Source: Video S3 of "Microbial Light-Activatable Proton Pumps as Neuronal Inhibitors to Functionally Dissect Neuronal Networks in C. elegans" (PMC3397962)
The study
The authors test light-driven ion pumps as tools to inhibit excitable cells in the nematode Caenorhabditis elegans, and combine them with the blue-light-activated depolarizing channel Channelrhodopsin-2 (ChR2) to study small neuronal circuits and the behaviour they control.

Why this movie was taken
It shows a strain carrying ChR2 only, with no inhibitory pump. Strain ZX831 (lite-1(ce314); lin-15(n765ts)) expresses ChR2::YFP from the sra-6 promoter in the ASH sensory neurons, which detect noxious stimuli, and weakly in ASI. A young adult, raised with the cofactor all-trans retinal, moves freely on agar without food under a stereomicroscope. The whole field receives blue light (450–490 nm, 0.41 mW/mm²) for 3 s. The movie opens with a title card and a worm drawing marking ASH and ASI in green; the live images are greyscale and do not show fluorescence. An overlaid graph plots velocity (red, mm/min; positive forward, negative backward) against time (s); its blue box marks the light, 3–6 s. The camera ran at 15 frames per second; playback speed and scale are not stated.

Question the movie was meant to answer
Does the worm's movement or posture change in relation to the blue light, and if so how and when?

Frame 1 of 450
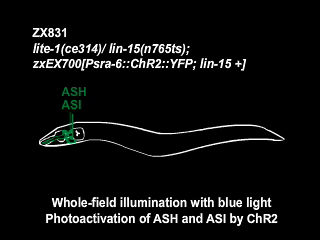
The system is the nematode's escape circuit, which turns a noxious stimulus at the nose into a retreat. ASH is a pair of ciliated sensory neurons; the drawing places the labelled cells beside the pharynx, just ahead of its terminal bulb, with dendrites reaching the nose tip. From other work, harsh chemicals, high osmolarity or nose touch depolarize ASH, which releases glutamate in the nerve ring onto command interneurons, including AVA and AVD. These drive the A-type motor neurons for backward crawling, while AVB and PVC favour forward crawling through the B-type motor neurons. An ASH-evoked reversal is often followed by a deep turn that reorients the animal.

Here ChR2, made functional by retinal, should let blue light depolarize ASH directly, bypassing its normal sensory receptors. ASI expresses it weakly, and the sra-6 promoter is also listed as active in the PVQ interneurons (PMC3431400), so under whole-field light a contribution from either cannot be excluded. The lite-1 mutation removes the main photoreceptor for the worm's own blue-light avoidance, so a response can more safely be assigned to ChR2. With no inhibitory pump present, the test is whether activating these neurons is enough to trigger retreat.

This frame is only a title card: no living animal is visible, so its baseline locomotion and its response remain unknown.

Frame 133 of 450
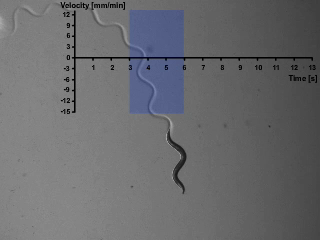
Before the light, the worm appears to be in a forward run, with its escape circuit not visibly engaged. The body holds a smooth, shallow S-shaped wave, and a single groove of similar wavelength trails from one end across the agar. Each body segment has therefore probably followed the path of the one ahead, with little sideways slip. This makes the end away from the groove the likely head, though a still frame cannot prove direction and no velocity has been plotted yet.

From other work, AVB and PVC support this gait through the cholinergic B-type motor neurons, which contract muscle on one side while GABAergic D-type neurons relax the other. Stretch feedback helps pass each bend toward the tail. The long track without a sharp turn near the animal fits sustained travel off food. ASH has presumably not yet been driven by ChR2, so this posture is the baseline against which to judge a reversal.

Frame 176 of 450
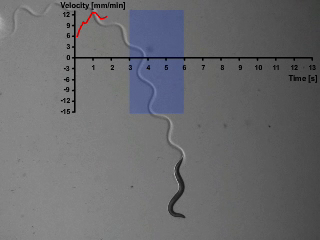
The worm is making a sustained forward run, so the escape circuit remains disengaged. The head pushes onto fresh agar while the tail lengthens the groove, confirming the head assignment suspected earlier. Established bends stay nearly fixed on the agar as the body slides through them; in the worm's own frame, the wave therefore travels from head to tail. This is the pattern expected when B-type motor neurons and stretch feedback dominate.

Plotted velocity climbs from about 6 to 12–13 mm/min near 1 s, then settles around 11. The tail advances fairly steadily throughout, so part of that rise may come from how the trace was smoothed or started.

The head sweeps to one side, then back to the other, ending in a deeper bend. Head motor neurons such as SMD and RMD probably drive this spontaneous steering. At roughly 1.8 s on the graph, blue light has not begun, so ChR2 in ASH cannot account for it.

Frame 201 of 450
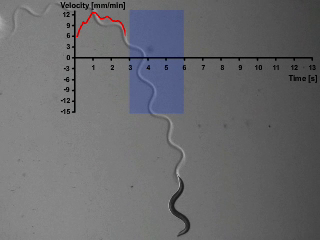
The worm is still running forward at close to its earlier pace just before the light. The tail draws down the groove by about a quarter of a body length in this second, much as before, and the deep bend behind the head stays almost fixed on the agar as the body slides through it. The head swings out of that bend and curls the opposite way, starting the next half-wave; AVB and B-type motor neurons are therefore probably still driving an unbroken forward gait, with no visible reversal.

Plotted velocity holds near 10 mm/min, then falls to about 6 by 2.8 s. The body shows no matching loss of speed: its tail keeps moving at roughly 14 body lengths per minute, against 15 earlier. The fall is therefore unlikely to be a spontaneous dip in motor drive. Smoothing that averages each moment with those around it could pull a later change backward in time. ChR2 in ASH has not yet been driven, since the field has not brightened, so this steady run is the state the light will act on.

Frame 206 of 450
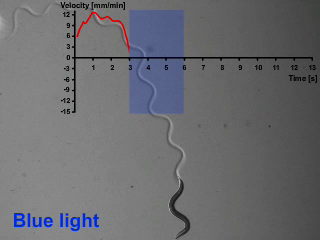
The light reaches the worm within this interval, and the forward run comes to a halt almost at once. The whole field brightens slightly and abruptly just after the interval begins, about 0.15 s before the light is labelled; this is probably the blue light itself leaking into the image. The worm goes on forward for a moment, the nose pushing slightly farther out of its bend and the tail drawing a little way down the groove. By the end of the interval the tail has almost stopped advancing, while the body keeps its S-shape without yet retracing its path.

ChR2 opens within milliseconds, so ASH is probably depolarizing already. The remaining delay, somewhat over a tenth of a second, would be spent on glutamate release, recruitment of AVA and AVD, and withdrawal of B-type drive before A-type motor neurons can push the body back.

Plotted velocity falls to about 2 mm/min by 3 s, in fair agreement with this near-stall, although the preceding run was still brisk when the trace had begun to drop. That fits a smoothed trace blurring an abrupt stop. ASH activation has so far ended the run but not produced a visible retreat.

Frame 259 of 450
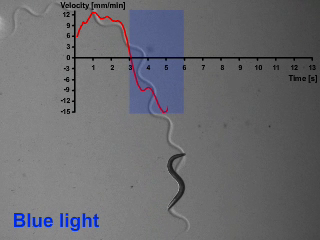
ASH activation has switched the worm from forward running to a vigorous retreat. The body hangs almost still for about 0.2 s, then by about 0.4 s after the field brightened the tail is leading backward, and the head withdraws with it, exposing the groove it had just made. Bends stay nearly fixed on the agar as the body slides through them, so the wave now runs from tail to head. AVA and AVD have probably recruited the A-type motor neurons while B-type drive fell.

The tail leaves the old groove on one side, bends deeply and later curls back to meet it, so posterior motor circuits are generating new bends rather than retracing the path. In other work, A-type neurons act as such oscillators (PMC5780044).

Plotted velocity reaches about −9 mm/min, pauses, then peaks near −15, faster than the forward run. Measured by how fast the body slides past its own bends, the retreat is steadier: about 14 to 16 body lengths per minute, rising to roughly 20 near the peak, against 16 to 18 in the forward run. The worm thus reaches close to full backward speed within about a second of light. The timing supports a ChR2-driven response, though one animal cannot exclude a spontaneous reversal.

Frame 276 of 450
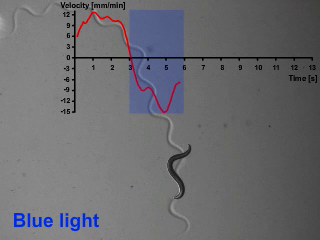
The worm is still retreating under light, and its backward wave keeps nearly the same pace although the plotted speed drops. The tail pushes onto fresh agar beyond the old groove and curls into a new bend opposite to the one before it, the mid-body bends stay nearly fixed, and the body goes on sliding tail-first through them at about 16 body lengths per minute, only a little below its fastest moments. A-type motor neurons are therefore probably still firmly in control, with no sign that ASH drive is failing.

Plotted velocity nevertheless falls from about −15 to −7 mm/min by 5.8 s. Both ends of the worm are curling sideways at this time, so motion along the body moves its centre less far. Much of the fall probably reflects this change of shape rather than weaker escape drive, if the trace follows the body's centre. ChR2 is known to desensitize to a smaller steady current and ASH synapses may adapt, but the crawl does not demand either explanation here.

The head curls sharply to one side and is drawn back around its own hook. SMD and RMD may be biasing the neck muscles toward a reorienting turn, but this could also be the backward wave reaching the head. The worm has not yet turned or resumed forward crawling.

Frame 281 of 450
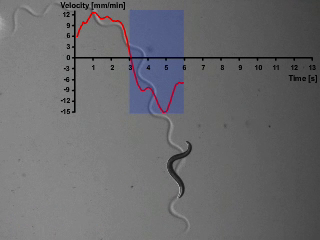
The blue light has just ended, and the worm is still backing up. The field dims back to its baseline at the start of this interval, about 0.15 s before the graph's 6 s mark, after 3 s of light. The tail tip pushes a little farther onto fresh agar and tightens its new bend, while the mid-body bends stay nearly fixed and the head slips back. Plotted velocity has levelled off near −7 mm/min, but the body still slides backward through its bends at about 16 body lengths per minute, unchanged across the end of the light.

ChR2 closes within tens of milliseconds, so ASH is probably starting to repolarize. AVA and the A-type motor neurons need not stop at once: transmitter already released, sustained AVA depolarization and a body wave already under way could all carry the retreat. This interval is too short after light-off to show true persistence.

The head hook has opened slightly as the nose withdraws beside the groove it left, which weakens my suggestion that a reorienting turn was starting; the hook more likely belonged to the passing backward wave.

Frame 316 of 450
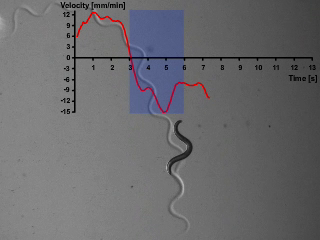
The retreat now clearly outlasts its trigger. About 1.5 s after the light ended the worm is still backing up, sliding through its bends at 16 to 18 body lengths per minute, as fast as it did under light. Plotted velocity stays near −7 to −8 mm/min and then rises to about −11 by 7.3 s, but along the body there is little change of pace. The retreat therefore looks like a held motor state rather than one fading with its stimulus. ChR2 should have closed long before this, so persistence probably lies downstream: slowly decaying calcium and transmitter release from ASH, or a sustained active state of AVA and its partners. A lasting retreat would carry an animal clear of a noxious source after contact ends.

The tail straightens its hook, then curls the opposite way on fresh agar, while the mid-body bends stay nearly fixed. Posterior A-type neurons are thus probably still starting new half-waves, not just coasting.

The head trails through the bends left by the body, with no large independent sweep. In other work, tyramine from RIM suppresses head movements during reversals (PMC3614513), but that cannot be tested here. No reorienting turn has begun.

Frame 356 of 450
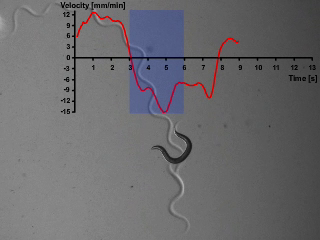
The escape sequence moves into its next phase: the worm stops retreating, bends its front end steeply and resumes forward crawling on a new heading. The tail barely gains ground beyond 7.6 s, and velocity crosses zero near 7.9 s, so the retreat outlasted the light by almost 2 s. The tail then slides forward, leaving its last hooked bend as a groove. Plotted velocity reaches only about 5 mm/min, but the U-shaped body is sliding along its own curved track at roughly 15 body lengths per minute by 8.5 s. The forward circuit has thus restarted close to its earlier pace; the body's centre gains little ground because the worm is rounding a tight bend.

The head swings away from its old track and back toward the tail before reaching out sideways, giving the body its U shape. This is a sharp reorientation, though the head never touches the body as in a closed omega turn. SMD and RIV, implicated in the head bend that opens such turns (PMC3614513), probably drive it while AVA activity falls and AVB and B-type neurons regain control. The turn begins as backing stops, long after light-off, so it probably belongs to the downstream motor program rather than direct ChR2 drive. It would steer an animal away from the hazard.

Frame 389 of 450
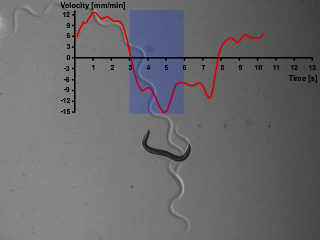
The forward motor circuit has held control for more than two seconds since the reversal ended, carrying the worm out of its sharp turn. The tail draws along the groove left by its last hook, while the deep bend stays almost fixed on the agar and passes from the mid-body toward the tail. Head-to-tail propagation has therefore resumed, as expected with AVB and B-type motor neurons dominant again.

The head reaches sideways and then curls to the same side as the earlier deep bend, with only a shallow counter-bend between. Alternating neck drive, probably from SMD and RMD, is thus still biased to one side, further turning the worm from its original heading.

Plotted velocity stays around 5–6 mm/min, but the tail covers roughly a quarter of a body length in 1.35 s, nearer 11 mm/min for a 1 mm adult, and the bends pass back along the body about as fast as before the light. The low trace therefore still reflects the curved path, which a body-centre measure would cut across, rather than a sluggish gait.

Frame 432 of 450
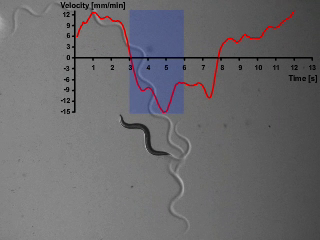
The worm completes its escape by settling back into a forward run on a new heading. The deep turning bend slides off the tail, and the body regains a regular S-wave that stays nearly fixed on the agar as the worm passes through it, so B-type motor neurons and stretch feedback probably again carry each bend from head to tail.

The head first swings over to the side opposite its earlier curl, extends forward, then bends back. The one-sided neck bias I described has therefore given way to balanced alternation, probably of SMD and RMD. The body axis now points roughly 130° from the original run, so retreat plus turn has swung the animal well past sideways and largely back the way it came, which would take it away from a real hazard.

Plotted velocity rises from about 6 to nearly 13 mm/min, matching the pre-light peak. Most of this gain probably reflects straightening of the path, since the bends pass along the body at much the same rate, about 16 to 18 body lengths per minute, throughout. By about 6 s after light-off, no lasting impairment of locomotion is visible.

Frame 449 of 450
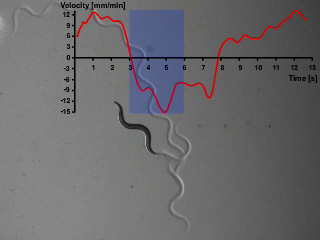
The worm stays in its recovered forward run, with no second reversal or sharp turn before the movie ends, nearly 7 s after light-off. The bends remain almost fixed on the agar as the body slides through them, and the tail lengthens its groove. The nose reaches forward and then bends to one side, starting the next half-wave, so head drive and B-type motor neurons probably continue to sustain normal propagation.

Plotted velocity peaks near 13 mm/min and eases to about 10.5. The tail covers roughly a sixth of a body length in 0.7 s, about 13–14 mm/min for a 1 mm adult, so the final dip looks like normal variation or smoothing at the trace's end.

In this animal, light on ASH was followed promptly by a retreat that outlasted it, a reorientation and full recovery of forward crawling. That fits ASH triggering a downstream escape program; without a no-retinal control or repeats here, sufficiency is supported rather than proven.

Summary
ASH neurons detect noxious stimuli; from other work, they excite the command interneurons AVA and AVD, which drive backward crawling through A-type motor neurons, while AVB, PVC and B-type motor neurons support forward crawling. Here ChR2 should let light depolarize ASH directly. Before the light, the worm ran forward at a plotted 10–12 mm/min, passing bends from head to tail at about 16–18 body lengths per minute. The field brightened for 3 s, starting about 0.15 s before the 3 s mark. The run stopped within about 0.15 s of this, and by about 0.4 s the tail led a retreat with bends running from tail to head. Plotted backward speed peaked near 15 mm/min at 4.9 s and fell to about 7, but the body slid backward through its bends at a fairly steady 14–20 body lengths per minute until long after light-off. Backing ended near 7.7–7.9 s. The worm then bent steeply, resumed forward crawling about 130–140° from its original course, and reached nearly 13 mm/min at 12.1 s. This sequence fits a brief ASH signal triggering a longer downstream escape program; no neural activity was visible.

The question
Yes. This worm's movement and posture both changed in close relation to the light. Forward crawling (frame 201) stopped almost as soon as the light came on (frame 206), then gave way to a retreat within about 0.4 s (frames 259 and 276). The retreat persisted after light-off (frames 281 and 316), ending almost 2 s later in a sharp turn and forward crawling (frame 356), with full recovery by the end (frames 432 and 449). The plotted slowing before 3 s fits a smoothed trace and a light that came on slightly before its mark; the body itself was not slowing beforehand. The movie answers clearly for this animal's behaviour, but only partly for cause: it has no repeats or no-retinal control, and ASI, or PVQ, where sra-6 is also active (PMC3431400), may contribute. In other work, 98% of worms with ChR2 only in ASH withdrew from blue light, and lite-1 worms without ChR2 reversed in only 8% (PMC3431400), which favours ASH.

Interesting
1. The retreat outlasted the light by almost 2 s, although ChR2 closes within tens of milliseconds. ASH output may decay slowly, or AVA and its partners may hold a sustained active state. In the companion movie, a worm that also carries the inhibitory pump Mac in the command interneurons stalls under the same light and crawls forward when it ends, with no delayed retreat. Lingering ASH output alone might have driven one, so this leans toward a state held by the command neurons, but it is one animal and Mac also reaches forward-promoting PVC. Silencing AVA only at light-off, with ASH and AVA calcium imaging, would test it.

2. The body backed along its own track at nearly the same pace early in the light, late in the light and in darkness, while the plotted velocity halved and rose again. Once started, the backward state may set its own speed rather than follow ASH input. The steady pace is fairly clear, its origin a guess. Grading the light intensity while tracking midlines in many worms would show whether ASH sets backward speed or only triggers retreat.

3. The retreating tail left its old groove and made new, alternating bends. Posterior motor circuits may generate backward waves actively, perhaps through A-type neurons, which can drive backward crawling without premotor interneurons (PMC5780044). The new path is clear, the mechanism uncertain here. Local inhibition of posterior A-type neurons during ASH-evoked reversals should abolish these bends if so.

